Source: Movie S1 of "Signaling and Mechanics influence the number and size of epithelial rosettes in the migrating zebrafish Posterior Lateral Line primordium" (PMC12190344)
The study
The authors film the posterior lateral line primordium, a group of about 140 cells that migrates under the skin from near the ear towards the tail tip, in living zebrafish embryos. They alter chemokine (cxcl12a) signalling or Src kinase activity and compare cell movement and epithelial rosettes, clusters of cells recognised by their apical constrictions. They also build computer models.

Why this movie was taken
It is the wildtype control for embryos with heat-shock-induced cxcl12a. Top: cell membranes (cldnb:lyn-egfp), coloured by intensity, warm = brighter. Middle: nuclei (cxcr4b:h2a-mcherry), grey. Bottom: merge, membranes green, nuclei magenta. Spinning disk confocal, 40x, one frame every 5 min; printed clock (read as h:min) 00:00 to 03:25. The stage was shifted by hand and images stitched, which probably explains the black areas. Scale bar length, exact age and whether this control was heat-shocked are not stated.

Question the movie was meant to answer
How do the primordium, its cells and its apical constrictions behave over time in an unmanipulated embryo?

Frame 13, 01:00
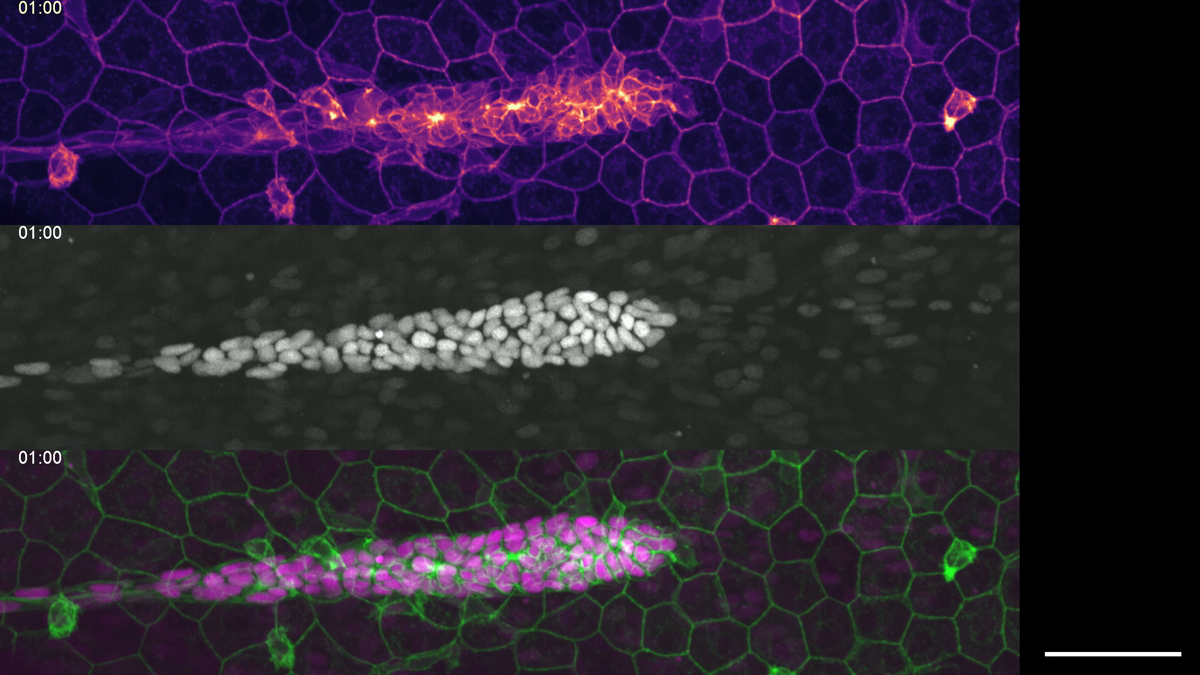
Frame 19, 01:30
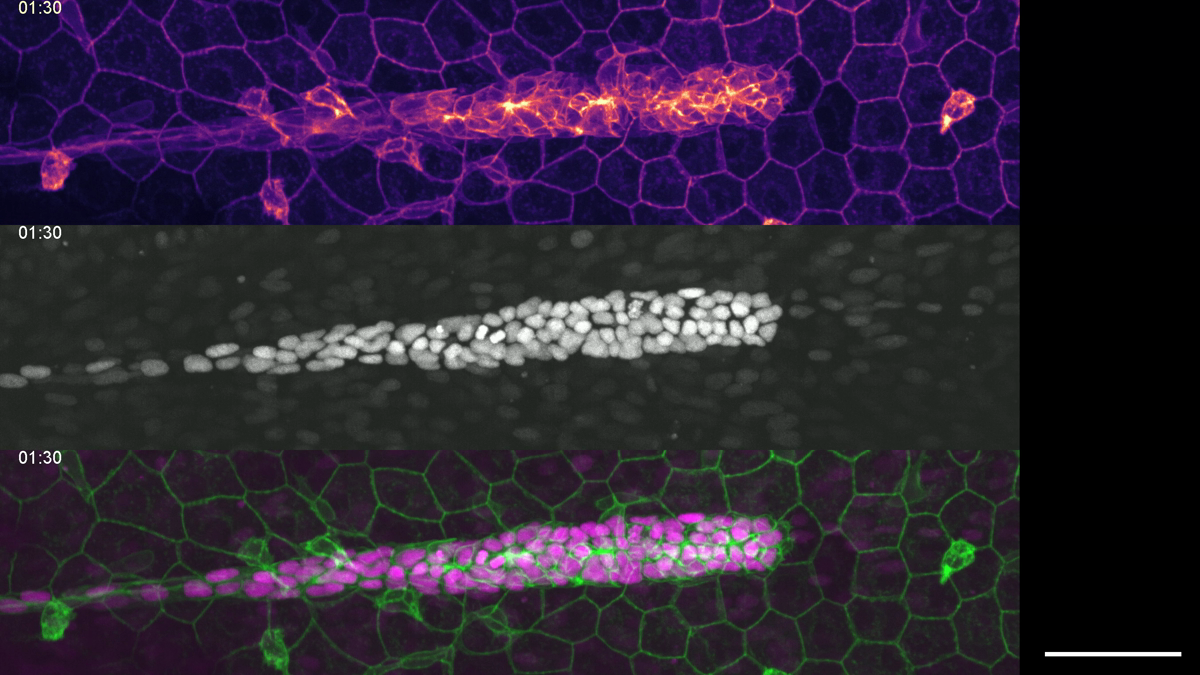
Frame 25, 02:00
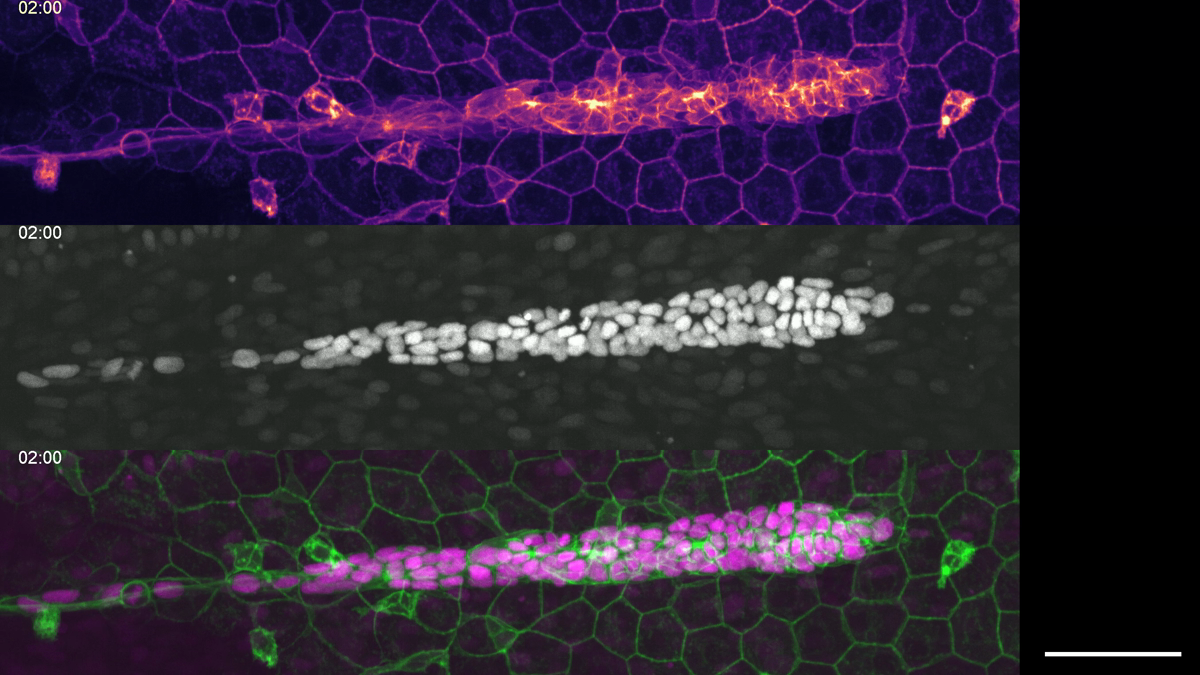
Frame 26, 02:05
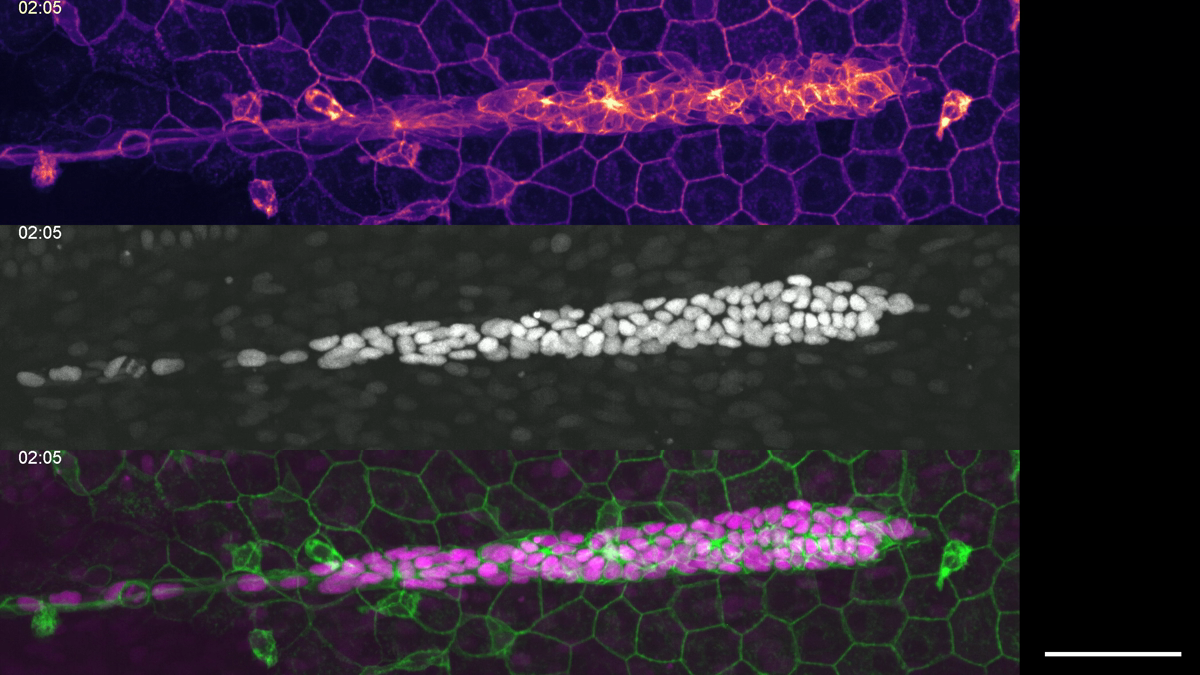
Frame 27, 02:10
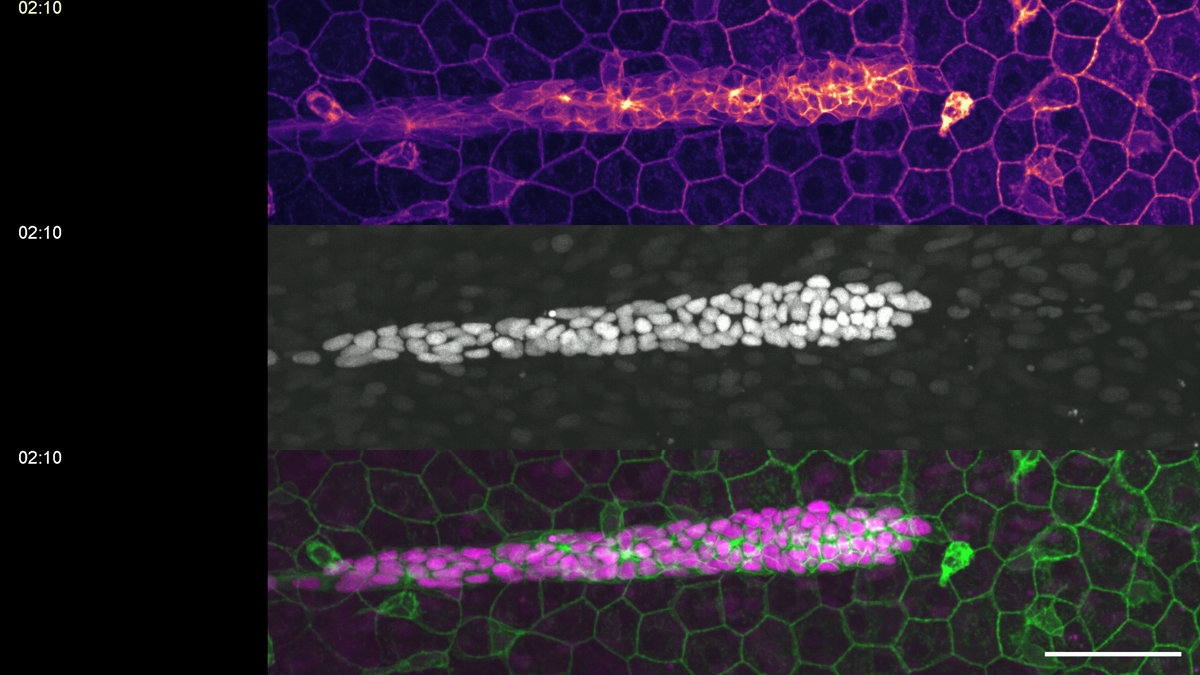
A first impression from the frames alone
A forward apical focus fades and a different centre closer to the existing rosettes stabilises. Seen: a focus gathers behind the tip by 01:00, moves with the front and dissolves into mesh after about 01:45. From 02:40 a discrete focus lies much nearer the mid-body foci and persists. Inference: apical constriction may begin at several sites, with the site nearer mature rosettes winning, rather than one focus maturing steadily. Merging, depth change or glare from an overlying skin cell remain possible.

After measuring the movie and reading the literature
Brief forward cluster fades; next rosette forms behind
In one normal zebrafish embryo, a bright knot of cell membranes near the front of the migrating primordium came and went within about an hour, while the next lasting knot appeared about 25 micrometres further back, apparently in a different group of cells.

As the primordium crawls tailwards, rosettes mature behind a leading zone of loosely organised cells. The first reader saw a bright forward point gather by 01:00 and fade, and another settle nearer the older rosettes from 02:40. I asked whether both are real and whether the same cells make them. The limits come first: this is one event in one embryo, seen in projection without an apical marker, and it did not clearly repeat in the two other movies that could show it.

The forward point lies 20-24 µm behind the tip in frames 12-20 and travels with the tissue. A fixed skin cell overlaps it in frames 11-13, so its apparent birth is contaminated; frames 15-18 are clean. It is the strongest point of the leading zone in only 8 of 12 frames and hardly exceeds bright mesh. I cannot say that it was an apical constriction.

The later point is solid. Its contrast rises from 62 to 78 over frames 31-34, it is the strongest in 12 of 12 frames, and it moves with the tissue while the glaring skin cell stays put. But its site is not new: a weaker peak is there in 11 of 12 frames between 6 and 17. It then sinks to mesh level in frames 18-26 (6 of 9 frames) before strengthening.

The motion of nuclei separates the two regions. Optical flow and block matching agree that cells under the forward point stay near the front. None of the points seeded there reaches the later focus, from 5 of 5 start frames, whereas 74-82% of points seeded on mature rosettes stay with them. From the early weak site 45-69% arrive; the rest miss. So merging or rearward movement of the first focus is unlikely. These are samples of a flow field, not tracked cells.

The simplest account is sequential maturation: cells next in line made the next focus while the leading mesh formed a passing convergence. That a rear site 'won' is untested. The control morphant has two short forward peaks that end, but its main leading foci persist or split; the sdf1a morphant shows persistence and fusion.

The preprint calls early rosette morphogenesis unstable. Figure 1A appears to show this embryo, leaves the leading mesh unmarked and ends before the later focus; Figure 2 and Supp Fig S1 do not show this event. The published version reports fusion and splitting in some controls, mainly in less mature protoneuromasts, and loss of a constriction under perturbation. What is left is one wildtype example of fading without fusion: a new case of a known kind.

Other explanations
The first five concern what the forward focus was or where the later one came from, and can overlap.
Skin overlap or projected dense membrane made the forward focus: about 35%. For: skin cell over it at frames 11-13, strongest peak in only 8 of 12 frames, contrast near the 90th percentile of mesh. Against: travels with tissue, converging membranes in frames 15-18.
Same cells form both foci, or merging: about 5%. Against: 0% of seeded points, two methods.
Later focus split from the mature rosette: about 5%. Against: peaks already 52 px apart at frame 9.
Forward focus persisted outside the projection: about 10%; cannot be tested without z-stacks.
Glare made the later focus: <3%, excluded by lab position.
Competition between sites (the reader's 'winning'): about 10-15%. For: rear site weak when the front one is bright, strong later. Against: one event, no perturbation, both visible in frames 12-17.
Stretch relaxed the forward focus, as in the authors' tension model: untested. PIV in S3 shows the leading zone fastest at 01:15 and 01:40, but I did not measure tension.

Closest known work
Nearest: PMC13405218 (opened), the published version of this work (Development 2026). Same: fusion and splitting 'sometimes observed in control embryos', mostly in less mature protoneuromasts toward the leading end; a constriction dissolves after Fgf10 induction. Left as new: one wildtype case where a forward focus fades without fusing and the next lasting focus comes from a separate cell region. Its Fig S1C,D (controls) could not be viewed and might show a similar case.
PMC12190344 (opened): source preprint, as above.
PMC10820872 (opened, passages): Mcf2lb/RhoA maintains apical constriction and integrity of trailing rosettes; transient forward foci are not addressed in the passages read.
PMC12190404, PMC7688310, PMC5235355: abstract openings only, not opened.

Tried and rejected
Glare for the later focus; merging or same cells; split from the mature rosette; splice, drift, duplicates, saturation. Random-point null did not separate the forward focus from bright mesh. Inferno colour-map inversion was replaced by magma (mean residual 4.0 against 7.9). Peak linking returned nothing twice and worked when rewritten. The forward-back closure number printed in a check was computed against unmatched points and is not used. Not possible here: 3D single-cell tracks, ZO-1 or myosin, Fgf inhibition.

